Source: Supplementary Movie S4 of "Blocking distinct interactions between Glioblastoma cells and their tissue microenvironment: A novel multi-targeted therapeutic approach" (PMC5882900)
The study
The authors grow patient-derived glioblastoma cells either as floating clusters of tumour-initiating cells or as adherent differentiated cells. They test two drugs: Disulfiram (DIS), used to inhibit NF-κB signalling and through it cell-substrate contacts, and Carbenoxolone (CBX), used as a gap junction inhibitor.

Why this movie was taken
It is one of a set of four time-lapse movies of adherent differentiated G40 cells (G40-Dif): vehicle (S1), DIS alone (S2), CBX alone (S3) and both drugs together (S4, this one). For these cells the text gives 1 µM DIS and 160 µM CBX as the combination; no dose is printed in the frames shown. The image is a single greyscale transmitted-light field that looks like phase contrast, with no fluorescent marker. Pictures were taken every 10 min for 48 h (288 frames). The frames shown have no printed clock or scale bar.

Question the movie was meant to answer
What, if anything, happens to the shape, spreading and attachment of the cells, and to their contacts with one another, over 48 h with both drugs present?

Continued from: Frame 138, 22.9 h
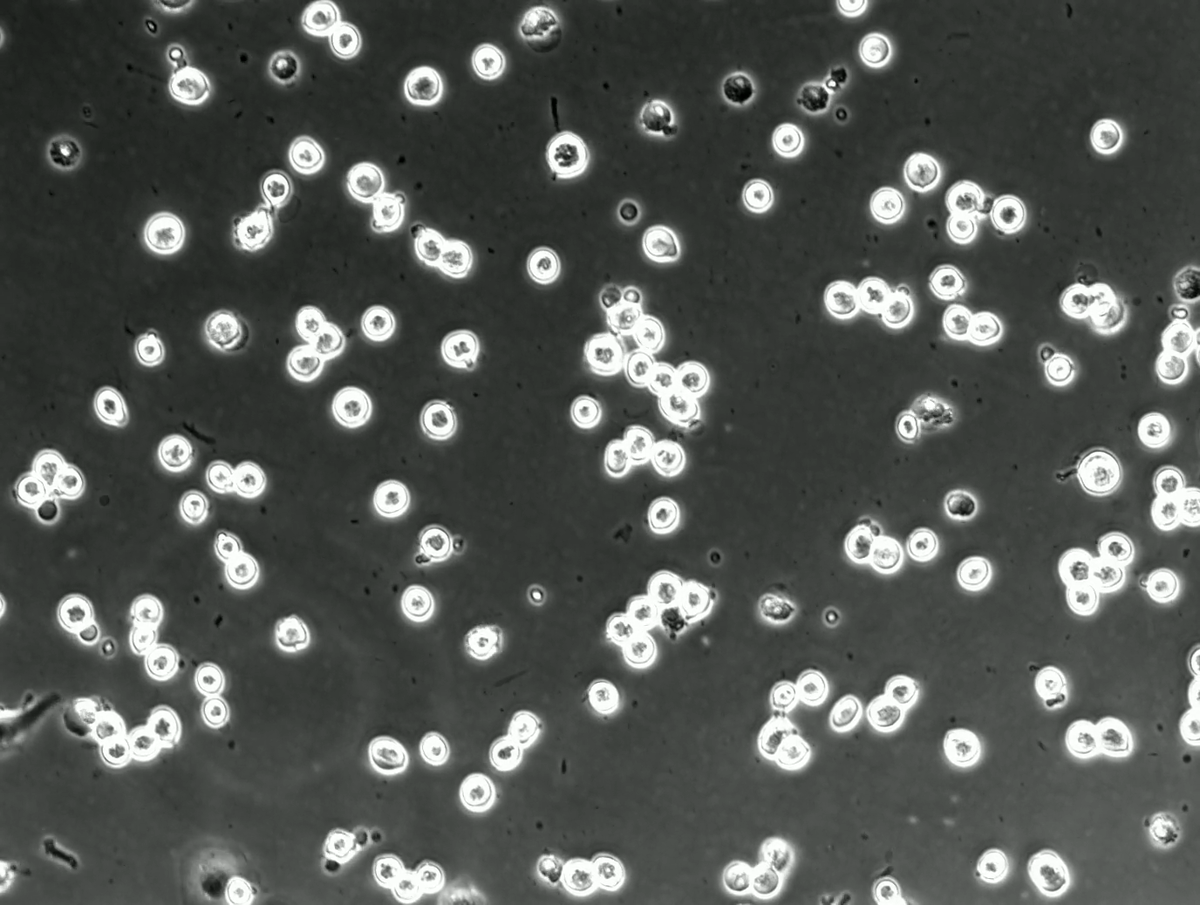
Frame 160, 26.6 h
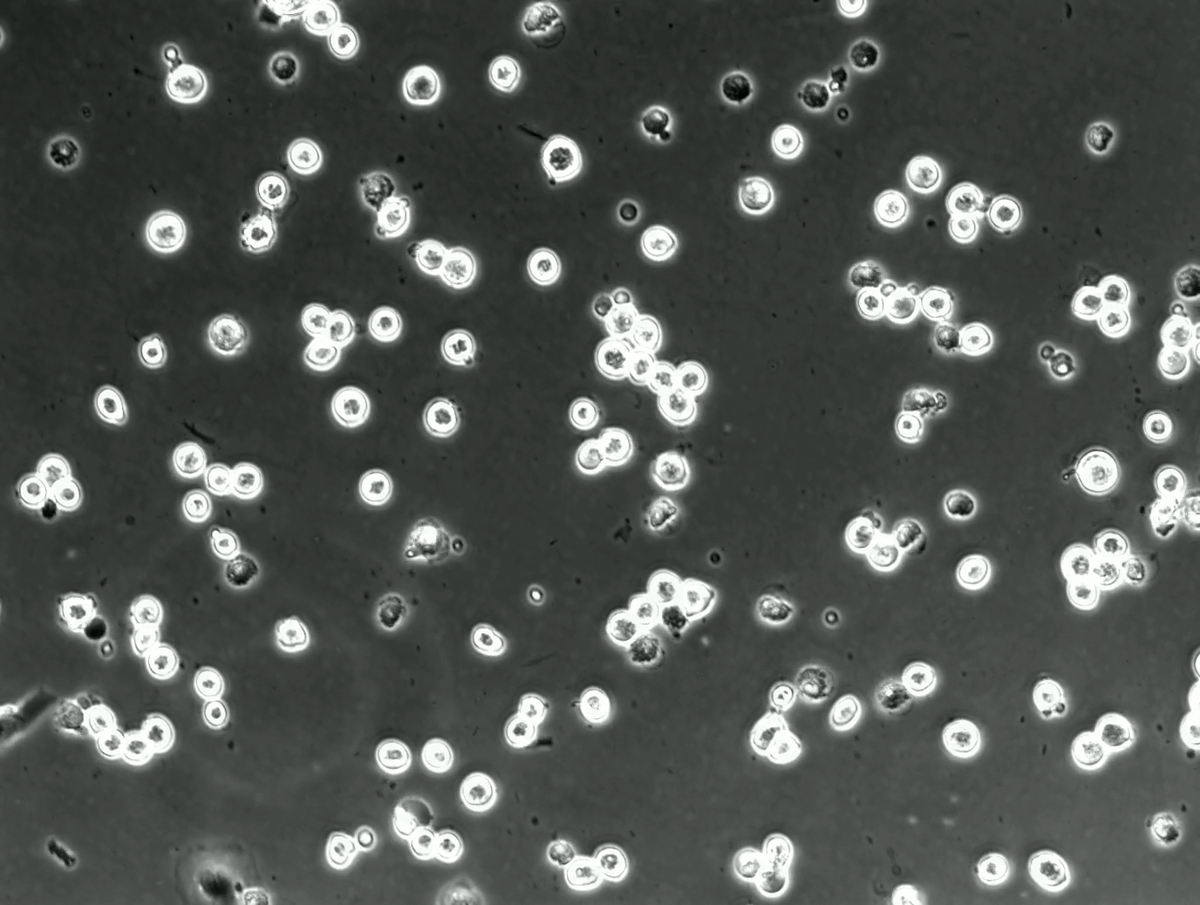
Death now accelerates, and membrane rupture probably accounts for many of the losses. A disc left of the lower-centre group is bright at 23.6 h, dull and grainy by 24.1 h, then condenses into a smaller dark remnant. One at upper right darkens by 24.8 h, and the lower-centre group's bottom cell by 25.4 h. Another cell stays refractile with small blebs until 25.9 h, then appears as a swollen, grainy body by 26.6 h, as expected if water enters a failing cell.

Death is not synchronised between touching cells: in a left-hand pair one darkens by 24.8 h while its partner stays bright, so contact does not impose a shared fate, though this cannot reveal channel function. Blebbing does not fix the outcome either, since the lobed disc left of the lower-centre group becomes a smoother, still bright oval.

Contacts still exchange. The trio below the central cluster loses a member by 24.1 h, while upper-right groups merge into a chain that retains dulled cells, so adhesion can outlast probable death.

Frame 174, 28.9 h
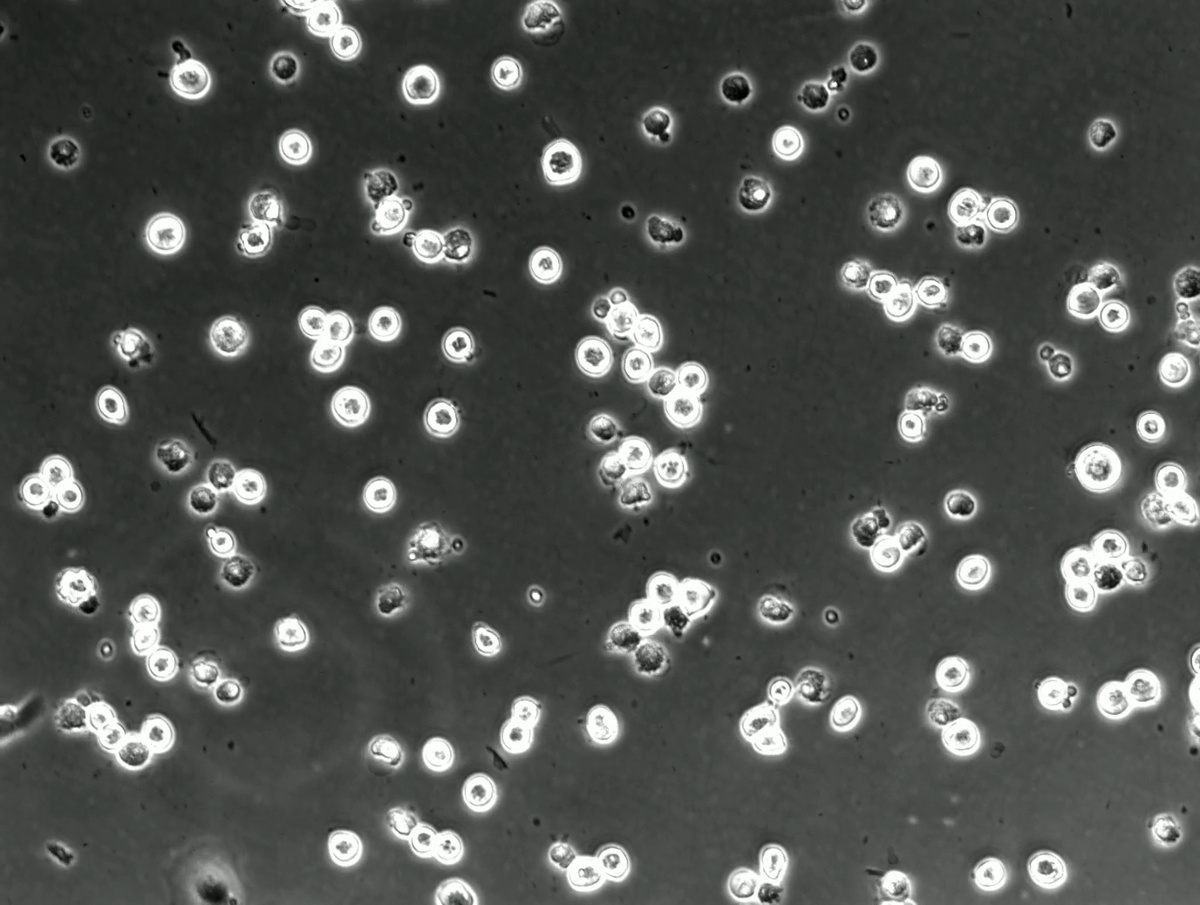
Death continues to gain on the rounded cells, and each loss is still abrupt, consistent with membrane rupture letting dry mass escape. An isolated cell above the central cluster is bright at 26.9 h and dark and grainy by 27.4 h, and one at upper right holds its halo until 28.6 h, then loses it by 28.9 h. A small disc at far left becomes swollen and lobed by about 28.1 h, probably dying through a blebbing or swelling route.

Clusters differ. In a left-hand group, one cell darkens by 27.4 h and a second only by about 28.2 h, while the large disc touching them stays bright. In a lower-left chain of four, a single cell dulls by 28.5 h. In the right-hand group, only the middle cell darkens, by 27.4 h. Neighbours' deaths may simply fall together by chance, and channel function remains unseen.

Adhesion persists past probable death: a dulled lower-right cell comes to sit against a second bright disc by about 28.1 h. Below the central cluster, separate cells pack together, while one cell leaves the cluster itself. No rounded cell visibly re-spreads, but the flat cell near the bottom left still holds its wide, thin rim.

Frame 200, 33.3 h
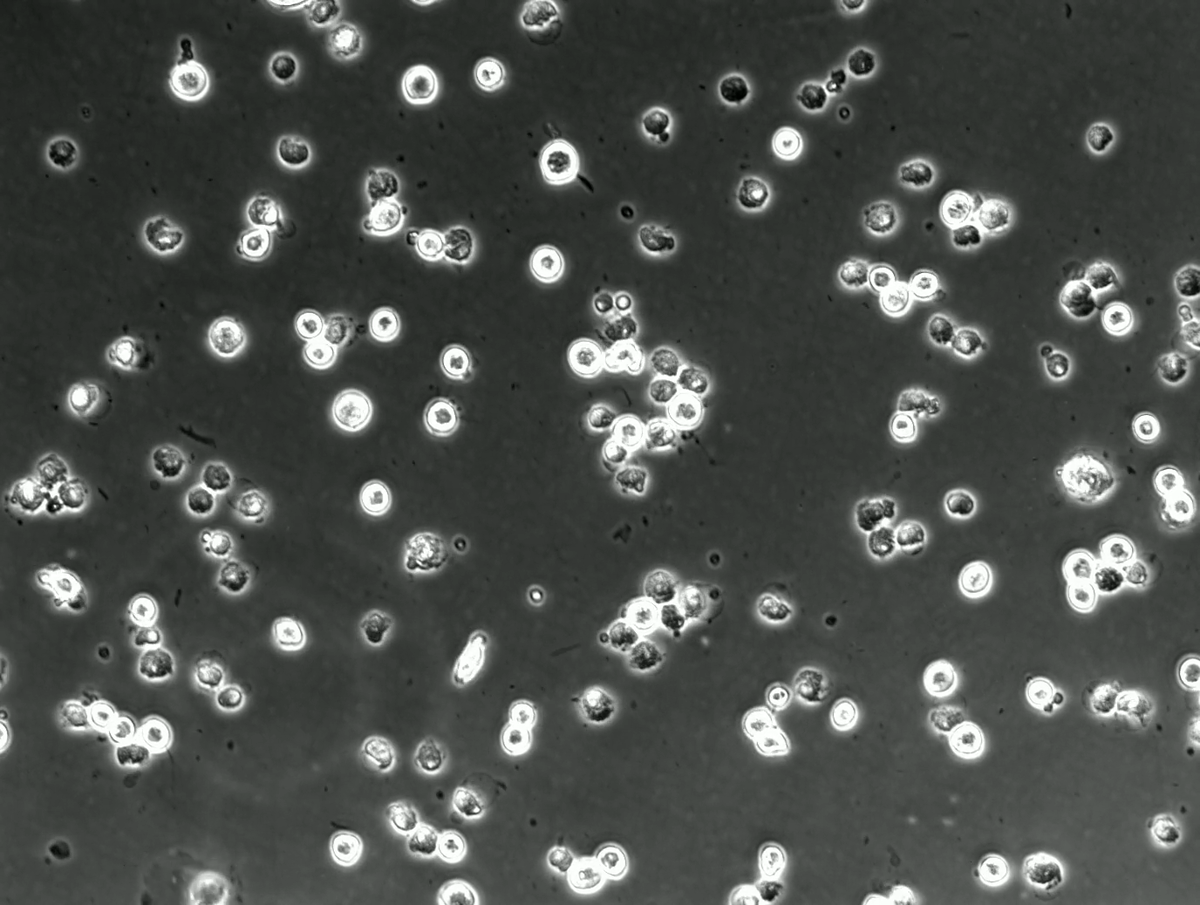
Death keeps spreading through the rounded cells, and neighbours now sometimes fail nearly together. In the far-left trio all three cells turn grainy between 29.6 and 30.4 h. This could reflect shared signals or substances released by a dying neighbour, or chance, since in the trio left of the central cluster only one member dulls by 31.8 h and two stay bright.

Single discs also lose their halos abruptly, two near the top by 30.4 h and one at upper left by 32.6 h, consistent with membrane rupture. Others fail in stages: an isolated disc left of the lower-centre group becomes internally grainy by 31.1 h and dark by 32.6 h, while a large right-hand cell swells into a grainy, lobed body from 31.8 h, briefly with a pale balloon on one side.

One bright cell instead elongates, shortens, pinches and lengthens again without separating. Its cortex is probably still active, but division is not shown. The flat cell near the bottom left, one of the last still spread, gathers into a rounded body by 33.3 h, leaving traces of its old margin, so contraction can still follow a very late loss of grip.

The central cluster's upper and lower groups meet by about 32.6 h, with dulled cells included, so adhesion outlasts probable death.

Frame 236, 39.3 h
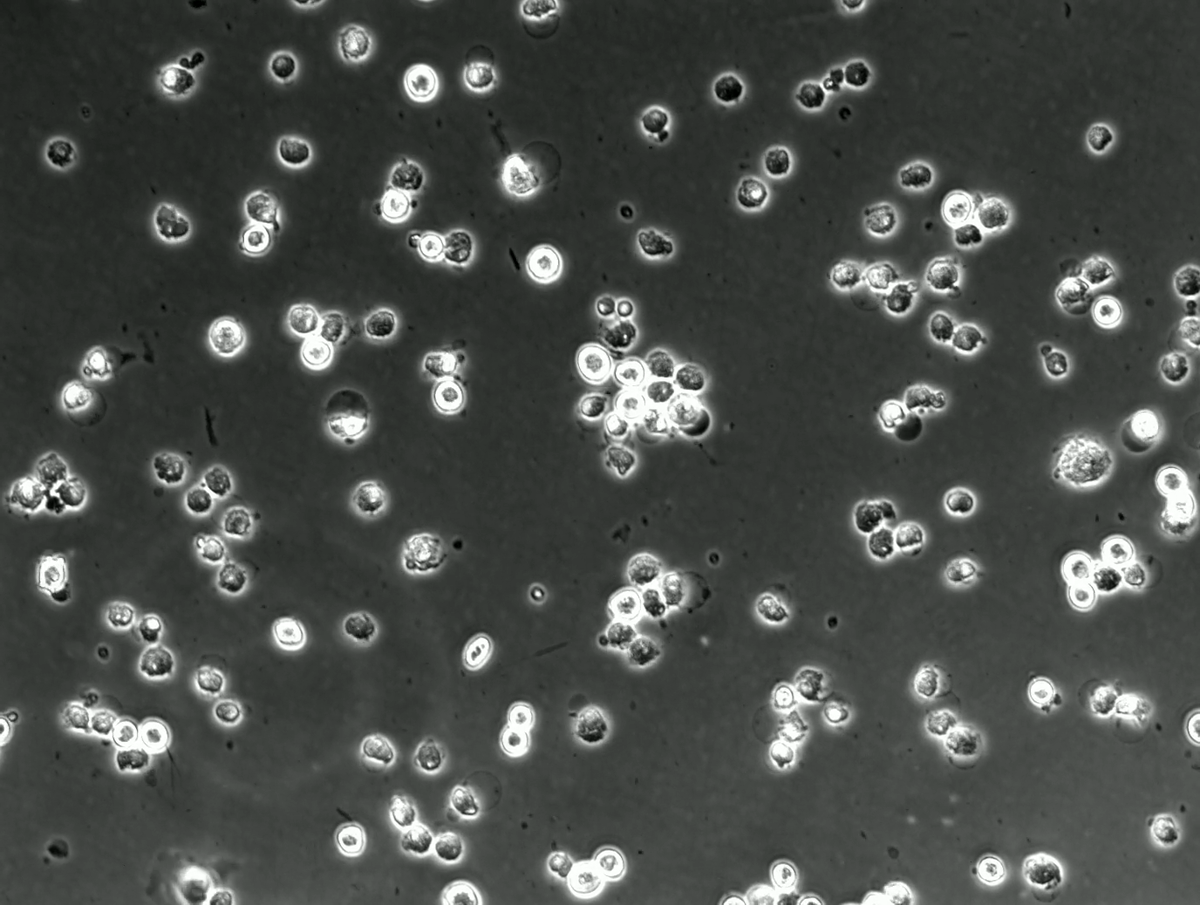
Death repeatedly includes a ballooning stage, as plasma membrane probably lifts off a failing cortex and fills with water. The large disc left of the central cluster loses its even brightness by 34.3 h, bears two dark bulges by 35.3 h and settles into one domed blister over a bright, condensed cap by 36.3 h. A large disc above the cluster stays refractile until past 36.3 h, then has grainy contents beside a thin, clear balloon by 37.3 h. Like the first ballooning cell at about 17 h, these fit lytic swelling or secondary necrosis better than small, reversible, contractile blebs, though the initial trigger is unknown.

Others darken without a visible balloon: a disc by the left-hand trio by 35.3 h, and an isolated one by 37.3 h. Two discs left of the cluster meet by 35.3 h, yet only the upper becomes grainy by 37.3 h, so fates still differ across contact.

The central cluster packs tighter by 35.3 h, dulled cells included. The elongating cell shortens to a bright oval without dividing. No disc re-spreads; the cell near the bottom left keeps ragged, low margins around a rounded body.

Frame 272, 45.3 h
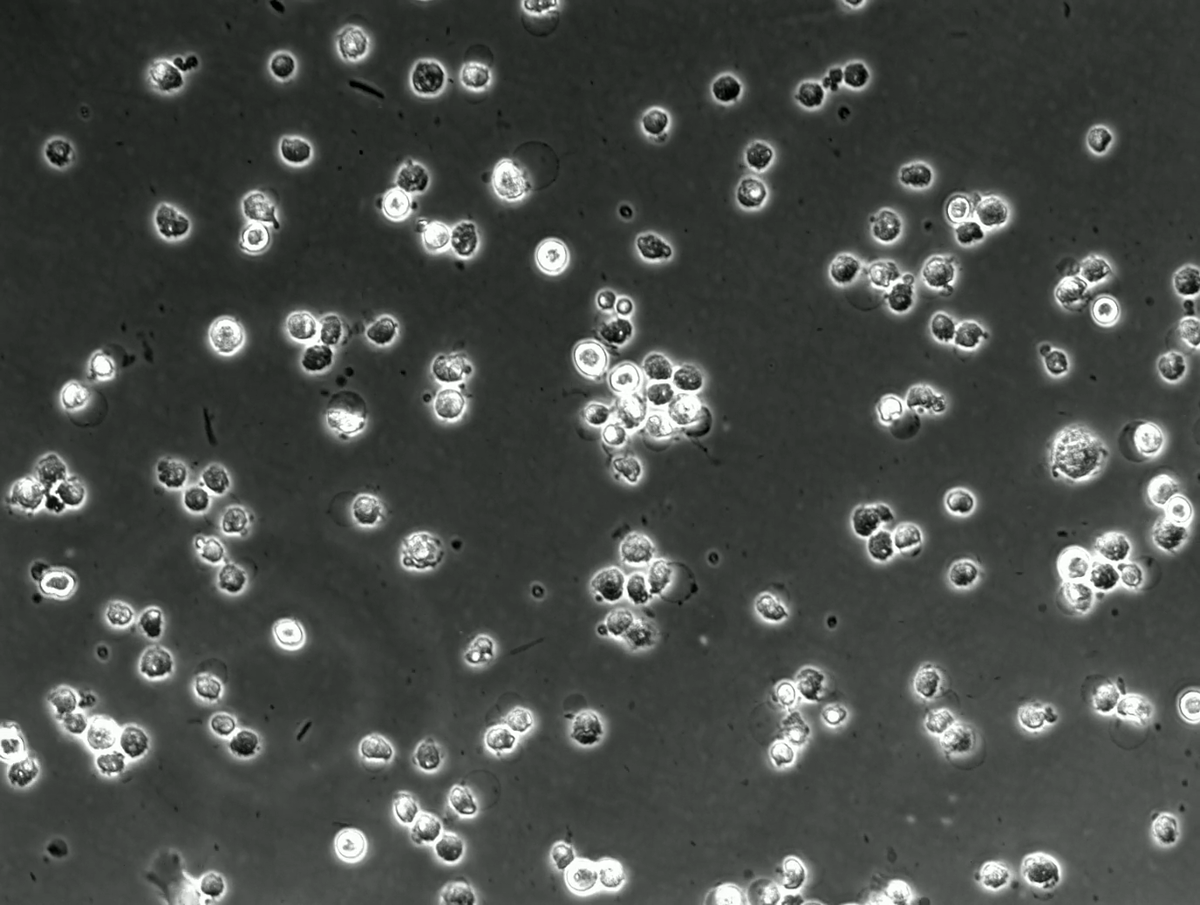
Death now reaches most of the cells that were still refractile, so even neighbours that had resisted for hours rarely escape. In the touching pair left of the central cluster, the lower cell turns grainy by 40.3 h, about three hours after its partner. In the nearby trio, another disc darkens between 42.3 and 43.3 h. Both members of a lower-centre pair dull together by 41.8 h, while a top disc holds its halo until 43.3 h and is dark by 44.3 h, fitting abrupt membrane failure.

Lytic swelling also continues: a cell left of the lower cluster gains a thin, clear balloon. Older blisters persist for hours, as expected of inert membrane sacs. The elongating cell stays bright until 44.3 h, then turns grainy without dividing.

A darkened disc drifts beside another by about 43.3 h, so contact can form passively, without crawling. Some bright discs remain, including two in the central cluster, and none re-spreads. One exception to the loss of spread is the cell near the bottom left: a bright disc amid dark margin pieces at 42.3 h, it lies lower and joined to a dark fan by about 44.5-45.3 h, probably a last attempt to extend and grip.

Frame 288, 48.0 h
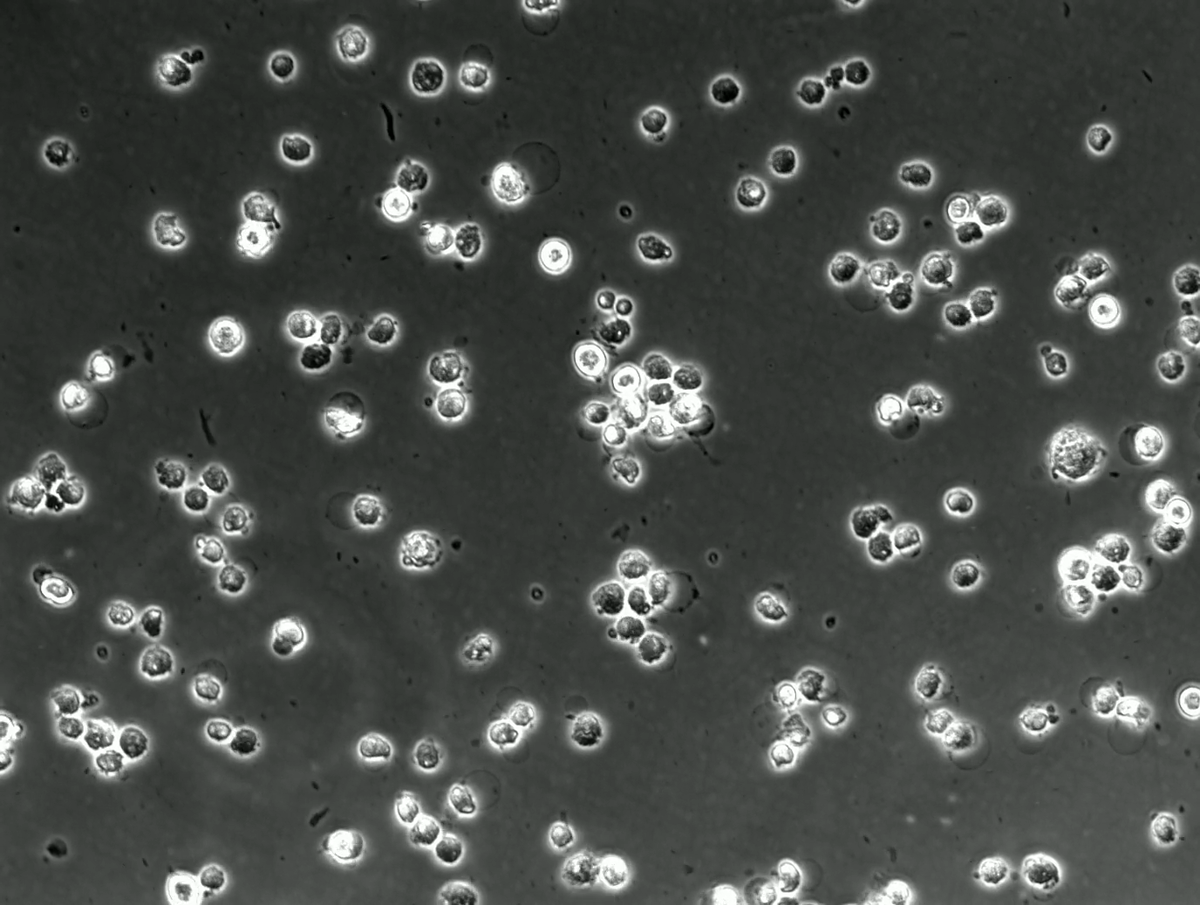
The last cells that still hold shape or refractility are now failing, while dead or dying neighbours shift passively. The spread cell near the bottom left pulls in its fan and rounds into a bright disc between about 46.2 and 46.7 h, so contraction can still follow late loss of grip. A bright disc at lower left fails in steps: its interior becomes uneven from about 46.8 h, and a dark bulge stands out by 48.0 h. The bright cell of the bottom trio changes abruptly instead, from refractile at 47.3 h to dark and grainy by 47.5 h, as expected of membrane failure, and a small neighbour then separates.

Below the central cluster, two blurred cells settle into focus against their group by about 46.2 h, and other grainy cells pivot or drift apart, more like passive movement than crawling.

Over 48 h, cells rounded first, kept exchanging contacts, then mostly died, by appearance. Roughly a fifth of the discs present at the peak remain bright, including two in the central cluster. In the companion movies, vehicle and Carbenoxolone alone leave the cells spread and filling the field, and Disulfiram alone rounds them only late, into clusters still mostly refractile at 48 h. The early rounding therefore belongs to the combination in this set, but channel closure is still not shown.

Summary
These differentiated glioblastoma cells stay flat while their substrate adhesions resist actomyosin tension; when that balance fails, they retract and round. At 0 h most were spread or polarised. Single cells drew in by 0.3-0.5 h, and retraction was general from about 0.8 h. By 4.0 h many were compact bodies held by thin processes, some leaving remnants behind. Retraction was contested: some rounded cells flattened again at about 3-4 h and a few protruded at about 4.2-4.9 h, but most soon contracted, so their adhesions probably never matured.

By 11.2 h most cells were discs, although a few kept processes or spread margins. Contacts then broke and re-formed, and from about 11 to 17 h discs gathered into clusters, probably by residual contraction, drift and adhesion. The first clear ballooning death came at about 16.6-17 h, and others lost refractility from 17.1 h, often abruptly, consistent with membrane failure. Refractile discs stayed near 130-145 from about 6 to 23 h, then fell to about 90 at 28.9 h and 26 at 48.0 h. Blurred, dull cells seen early were mostly flattened living cells, since several later became refractile. One cell near the bottom left kept a broad rim until about 30 h and briefly extended again at 45 h.

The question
The movie clearly answers the part about shape and spreading: with both drugs present, nearly all cells lost their lamellae and rounded (0.0, 4.0 and 11.2 h), without lasting recovery. It partly answers attachment: substrate grip fell sharply, but many discs stayed nearly in place through 48.0 h, so complete detachment is not shown. Cell-cell contact changed rather than disappeared: cords broke, yet bodies packed into clusters that persisted (11.2, 26.6 and 48.0 h). Most cells then died by appearance (26.6 and 48.0 h).

The companion movies set this in context. With vehicle (S1) or CBX alone (S3), cells stay mainly spread and fill most of the field by 48 h. With DIS alone (S2) they spread and fill the field until about 28 h, then round from about 33 h into clusters that still look mostly refractile at 48 h. Rounding within hours and widespread probable death therefore occur only with both drugs here, which suggests a combined effect. With one field each and different starting shapes, this does not measure synergy, and no movie shows gap junction closure or NF-κB inhibition.

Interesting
1. Rounding preceded widespread probable death by many hours. Lost anchorage may trigger death (anoikis), or both may follow drug stress. DIS-alone cells also rounded late while staying refractile, so rounding is not promptly lethal. The order is clear, the cause uncertain. Image adhesion, caspase and membrane-exclusion reporters together, wash the drugs out at 4 or 11 h, follow DIS-alone cells beyond 48 h, and compare with cells held rounded without drugs.

2. Cells formed and kept contacts after losing substrate grip, even beside darkened neighbours. Cadherins or other adhesion molecules may outlast integrin adhesion, although passive sticking could suffice. I am confident of the contacts, not of their mechanism. Label cadherins, chelate calcium, apply gentle flow, and measure dye transfer to test channel function separately.

3. Some cells carried clear balloons beside condensed or grainy bodies, first at about 17 h and more often after 34 h, while others darkened without one. This suggests lytic swelling or secondary necrosis by more than one route; swelling and membrane rupture mark lytic death in other cell lines (PMC6994697). I am moderately confident of lysis, but not of its trigger. Track annexin V, a membrane-exclusion dye and caspase activity, then test caspase and necroptosis inhibitors.

